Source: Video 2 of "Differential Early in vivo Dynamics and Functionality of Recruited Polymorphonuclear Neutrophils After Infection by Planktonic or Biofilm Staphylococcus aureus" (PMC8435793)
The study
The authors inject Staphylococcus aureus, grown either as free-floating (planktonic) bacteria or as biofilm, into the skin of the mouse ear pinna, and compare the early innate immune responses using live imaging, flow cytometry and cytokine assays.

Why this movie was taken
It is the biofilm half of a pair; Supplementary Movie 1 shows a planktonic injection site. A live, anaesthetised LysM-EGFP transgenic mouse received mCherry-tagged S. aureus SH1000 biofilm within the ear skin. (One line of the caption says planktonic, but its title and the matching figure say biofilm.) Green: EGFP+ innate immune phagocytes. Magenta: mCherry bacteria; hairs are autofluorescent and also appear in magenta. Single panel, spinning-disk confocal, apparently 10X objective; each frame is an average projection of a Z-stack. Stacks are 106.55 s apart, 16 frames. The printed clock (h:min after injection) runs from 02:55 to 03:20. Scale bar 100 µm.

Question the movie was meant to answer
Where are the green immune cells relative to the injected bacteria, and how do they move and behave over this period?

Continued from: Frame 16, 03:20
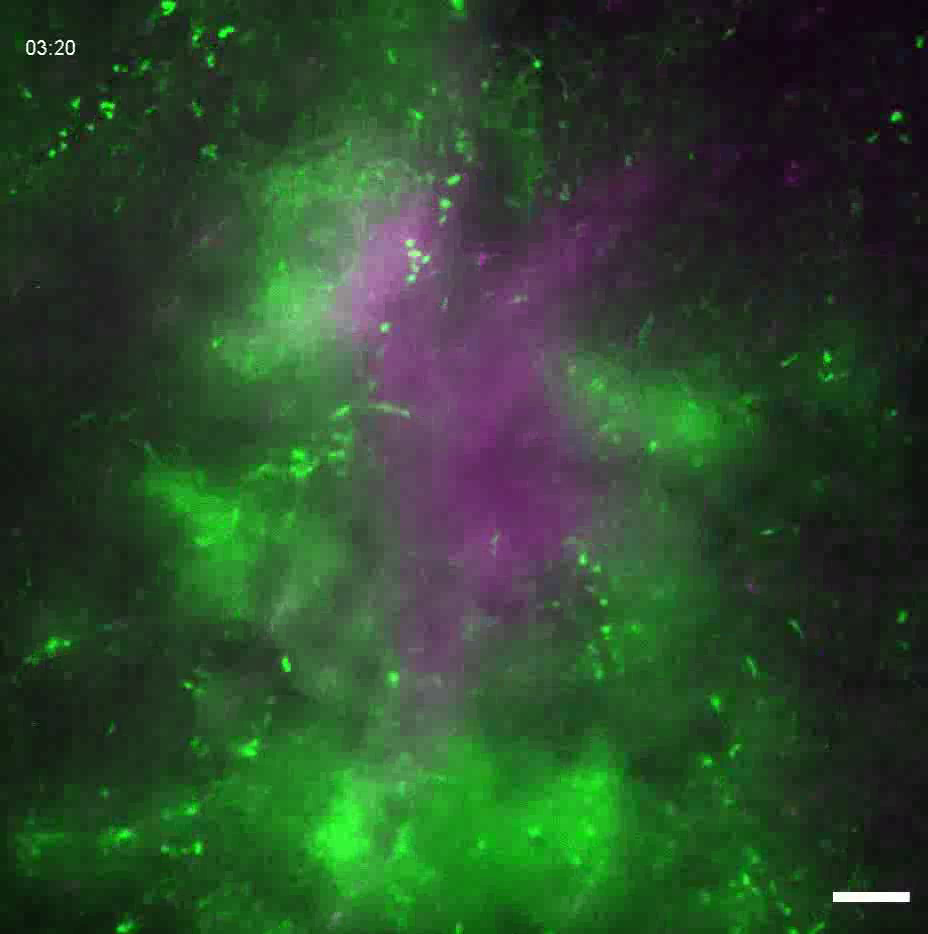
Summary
In the infected ear skin, LysM-EGFP phagocytes, probably mainly neutrophils, crawl around a staphylococcal biofilm and only small groups overlap its core. At 02:55 they already flank the mCherry deposit and fill the tissue beyond its lower end, so much recruitment happened before imaging. From 02:58 to 03:08 compact cells move in file along the upper margin, roughly 5-10 µm per minute, and several cross onto the densest bacteria, while one cell crawls about 100 µm up the thin lower deposit. By 03:15 at least four gather within about 45 µm over the densest part, and about five remain there at 03:20. From 03:08 to 03:17 a narrow EGFP strand extends about 60 µm over the middle edge, then stops. Some cells turn away or follow distant paths. Diffuse EGFP rises from the start, by about a fifth over the deposit by 03:13, while fixed cells keep their brightness, so phagocytes are probably still accumulating out of focus. mCherry falls about 30% in all, evenly and beginning long before the hairs vanish near 03:17. It also fades at the planktonic site, so bleaching is likelier than depth drift or clearance.

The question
The movie answers this partly. Bright EGFP bodies are about half as dense in the deposit's core, more than 60 µm inside its edge, as in the outer 60 µm. Behaviour is mixed: active crawling along margins (03:01, 03:08), gathering over the densest bacteria (03:15, 03:20), and movement not aimed at the deposit (the distant string at 03:15). It does not show whether overlapping cells are inside, above or below the biofilm, or whether they engulf bacteria, because each frame averages a stack. Frames nearly two minutes apart leave cell identities uncertain. At the planktonic site (Supplementary Movie 1, similar times) the core also holds fewer bright bodies than distant tissue, but its outer band is no richer than its core. A sparse core alone is therefore not specific to biofilm; crowding at the edge may be. Two single sites cannot settle this. Earlier work in the same ear model found few phagocytes infiltrating biofilm, with contacts mainly at its periphery and slower cells (PMC6990489), which fits but does not prove exclusion here.

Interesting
Phagocytes accumulate at one small spot in the densest biofilm. This could be an early swarm, with cells relaying LTB4 (as in injured zebrafish, PMC8298094), or trapping by matrix. In mouse skin infected with S. aureus, macrophages also make LTB4 that abscess formation needs (PMC6107286). I am confident of the grouping, unsure of the cause. Blocking the LTB4 receptor, and digesting the matrix separately, with faster 3D tracking, would distinguish them.

Cells reach that spot in single file, with traffic both ways, and the strand on the other flank continues the line of a second file. They may share vessels, fibres or tissue clefts. The files are clear; the routes, and whether the strand is one stretched cell or several, are unknown. Labelling vessels and imaging collagen by second-harmonic generation would help.

The elongated cell over the lower deposit never moves and lies at the end of a hair shaft. It dims by half as the hairs vanish, so it may be a resident macrophage near a follicle, above the bacteria, rather than a cell stuck in biofilm. It could also be autofluorescence. My confidence is low. Unprojected stacks, macrophage markers and EGFP-negative mice would test this.

